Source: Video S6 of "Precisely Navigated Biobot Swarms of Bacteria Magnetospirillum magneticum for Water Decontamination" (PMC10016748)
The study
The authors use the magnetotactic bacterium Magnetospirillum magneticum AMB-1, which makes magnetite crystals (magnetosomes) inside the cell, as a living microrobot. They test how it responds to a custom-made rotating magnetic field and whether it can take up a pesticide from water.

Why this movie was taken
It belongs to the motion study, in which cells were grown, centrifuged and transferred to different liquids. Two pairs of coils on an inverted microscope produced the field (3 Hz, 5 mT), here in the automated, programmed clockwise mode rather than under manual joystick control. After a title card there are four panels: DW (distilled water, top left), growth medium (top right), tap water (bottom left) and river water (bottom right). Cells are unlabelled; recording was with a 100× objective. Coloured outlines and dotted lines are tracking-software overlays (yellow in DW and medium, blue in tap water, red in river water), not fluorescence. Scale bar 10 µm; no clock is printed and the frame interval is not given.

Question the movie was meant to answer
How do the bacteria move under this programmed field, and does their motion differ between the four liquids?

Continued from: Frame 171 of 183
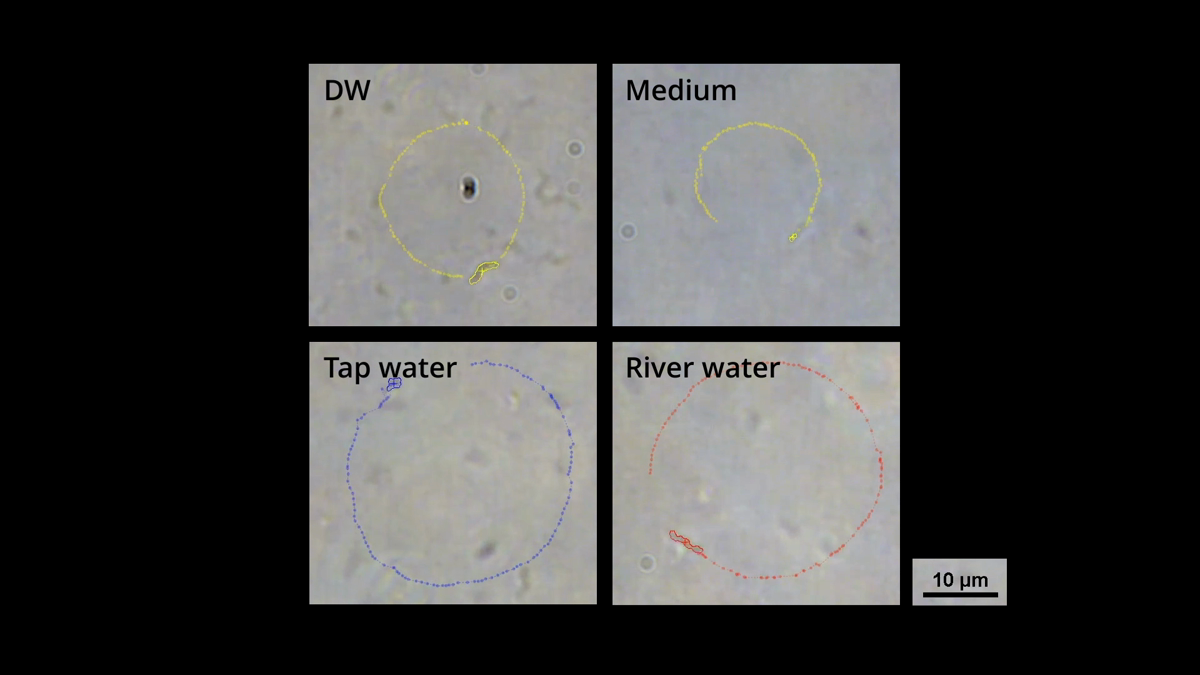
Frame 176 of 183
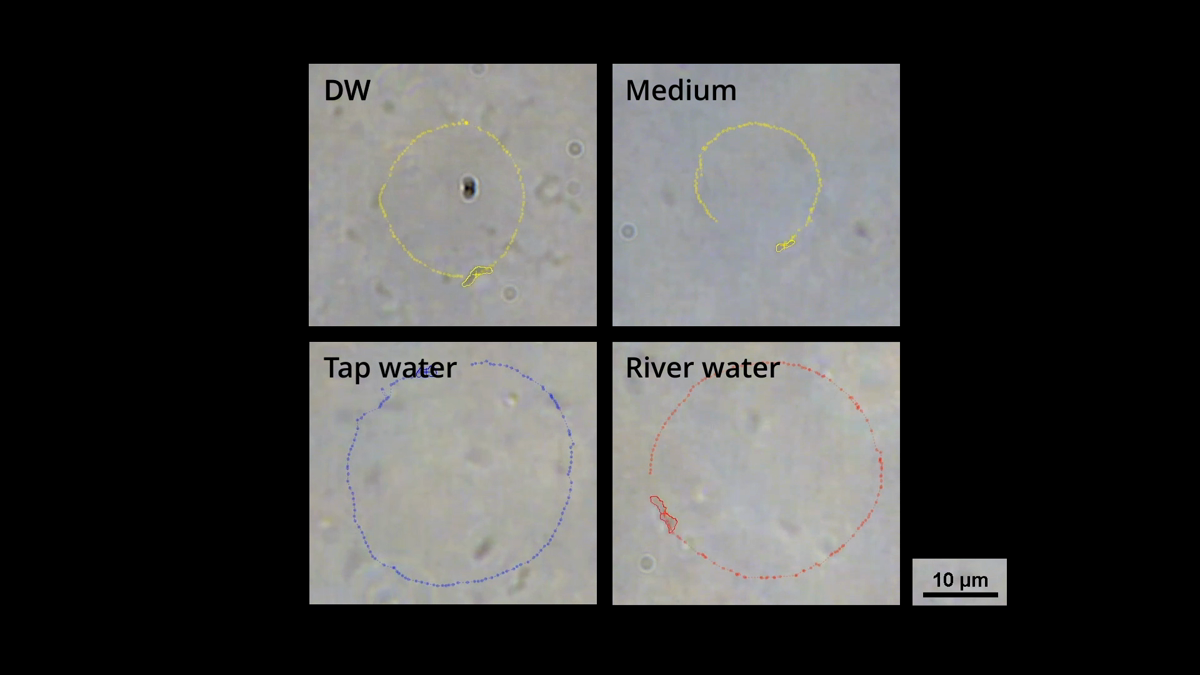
The bacteria in tap water, river water and medium are still swimming through the clockwise turn, whereas the distilled-water cell has come back to its start. Its front ends about 1 µm from there, then its whole panel, background included, stays identical frame after frame. The clip has therefore ended, and this is not flagellar arrest or attachment.

The tap-water cell advances about 4.5 µm and the river-water cell nearly 5, with their front ends roughly 5 and 3 µm short of closing. Their headings have each swung about 335°, and the river-water body itself rotates some 25°, so magnetic turning still keeps pace with flagellar thrust. The medium cell covers only about 1.5 to 2 µm and has reached roughly 285 to 290°. Its tracking began later, but the remaining gap suggests that turning rates are similar, not identical, if the panels play at the same rate.

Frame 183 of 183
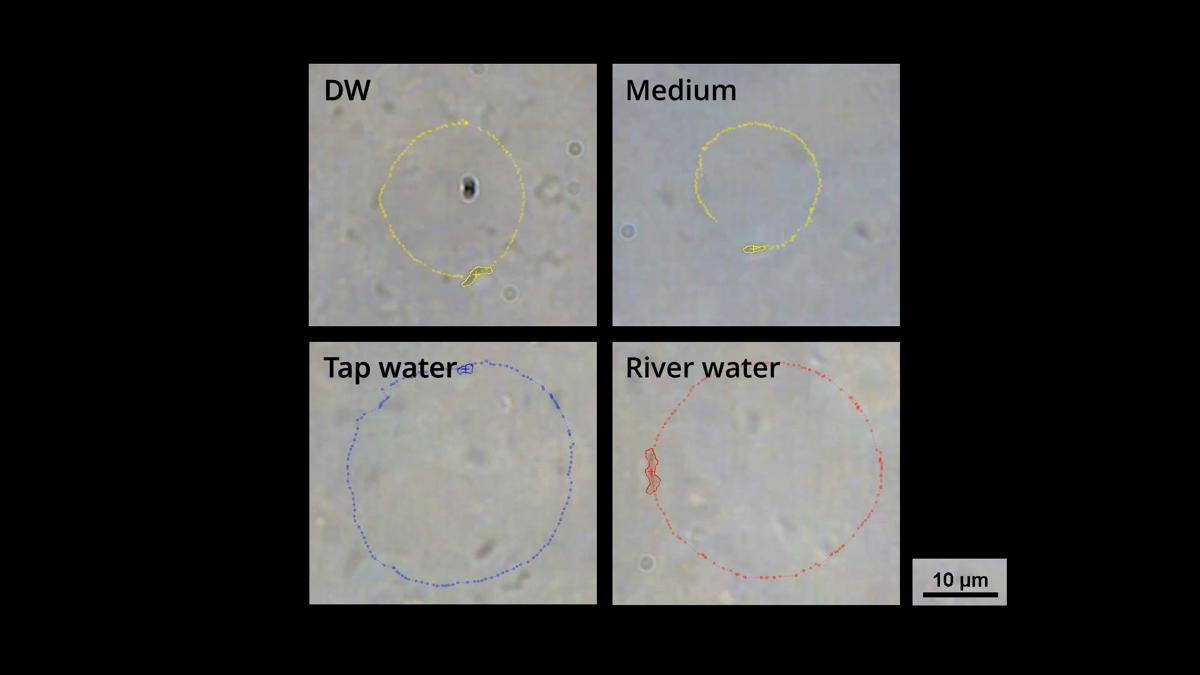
The bacteria in tap and river water now complete their clockwise circles, so flagellar thrust and turning stayed coupled through a full revolution. The river-water cell advances about 6 µm, its axis turns another 25 to 30°, and its centre meets the start of its track. The tap-water cell covers about 5.5 µm, keeps moving almost to the last frame and ends within about 1.5 µm of its start.

The medium cell moves 3 to 4 µm and reaches about 310°, with 5 to 6 µm left to close. With its later tracking, that puts its turning rate only slightly below the others, about 3.2° per frame against 3.6 to 3.8°, if the panels play alike.

Final radii of about 8 µm in medium, 10 in distilled water and 15 in tap and river water therefore mainly reflect swimming speed: the tap- and river-water cells go about twice as far per frame as the medium cell. This does not make medium a slow liquid, because an untracked neighbour there earlier covered about three times the tracked cell's distance per frame. One tracked cell per liquid cannot separate a liquid effect from individual variation.

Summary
AMB-1 separates steering from propulsion. From other work, its magnetosome chain lets a field turn the cell passively, while motor-driven flagella push it along its axis. No frame interval is given, so times are frame numbers.

Cells appear at frame 76 and are swimming lengthwise by frame 83, while nearby specks stay put, which argues against bulk flow. By frame 93 all four tracked cells are curving clockwise. Three have passed half a circle by frame 141 and approach three-quarters by frame 153. The distilled-water cell returns to its start and its clip ends by frame 174; the tap- and river-water cells essentially close by frame 183. The medium cell, tracked later, reaches about 310°. None visibly reverses.

Radii are about 8 µm in medium, 10 in distilled water and 15 in tap and river water. Turning rates are similar, 3.2 to 3.8° per frame, so a shared field probably sets the turn and thrust sets the circle's size. Abrupt outline changes were mostly tracking errors.

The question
Largely answered for the tracked cells. Under the programmed clockwise field, each swims forward around a clockwise, nearly circular path (frames 93, 124, 153 and 183). The pattern is the same in all four liquids, but the tap- and river-water circles are nearly twice as wide as in medium. If the panels play at equal rates, those cells swim about twice as fast as the medium cell.

The liquid is not shown to cause this. Only one cell per liquid is tracked, and an untracked neighbour in medium moves about three times as fast as the tracked one (frames 79–88).

Magnetic steering is well supported, not proved. An untracked river-water bacterium turns about 100° clockwise almost parallel to the tracked cell (frames 82–116), and neighbours in distilled water and medium briefly do the same. Circling near glass would leave headings unrelated. In the paper's arbitrary-motion movie, most cells in the same liquids swim fairly straight and bend either way. A counterclockwise run of the same cells would settle it.

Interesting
First, the circles are too wide for one turn per 3 Hz cycle. A 15 µm radius would need nearly 300 µm/s, against a mean of 44 to 49 µm/s reported for AMB-1 (PMC3861366). Slippage should vary with each cell's magnetic moment and drag, yet cells of different length turn alike and neighbours stay parallel, so a slowly programmed field direction is more likely. I am fairly confident of the mismatch, less of its cause. Recordings with the field vector logged would decide.

Second, the distilled-water cell swims a full circle in a liquid with few ions or nutrients. It may use stored reserves and keep its ion gradient for a while; carried-over medium could also help. The swimming is clear, the explanation a guess. Speed over hours, with membrane-potential dyes or uncouplers, would test it.

Third, control is not uniform. A bright river-water body travels over 30 µm nearly straight while the tracked cell turns about 125° (frames 98–132). A tap-water rod holds its heading for some 35 frames, then tips end-on and leaves focus (frames 94–158). In distilled water a small body curves counterclockwise (frames 138–166). These are probably weakly magnetic or non-magnetic cells; confidence is moderate that they are unsteered, low about why. Tracking every cell, then imaging magnetosomes by electron microscopy, would help.

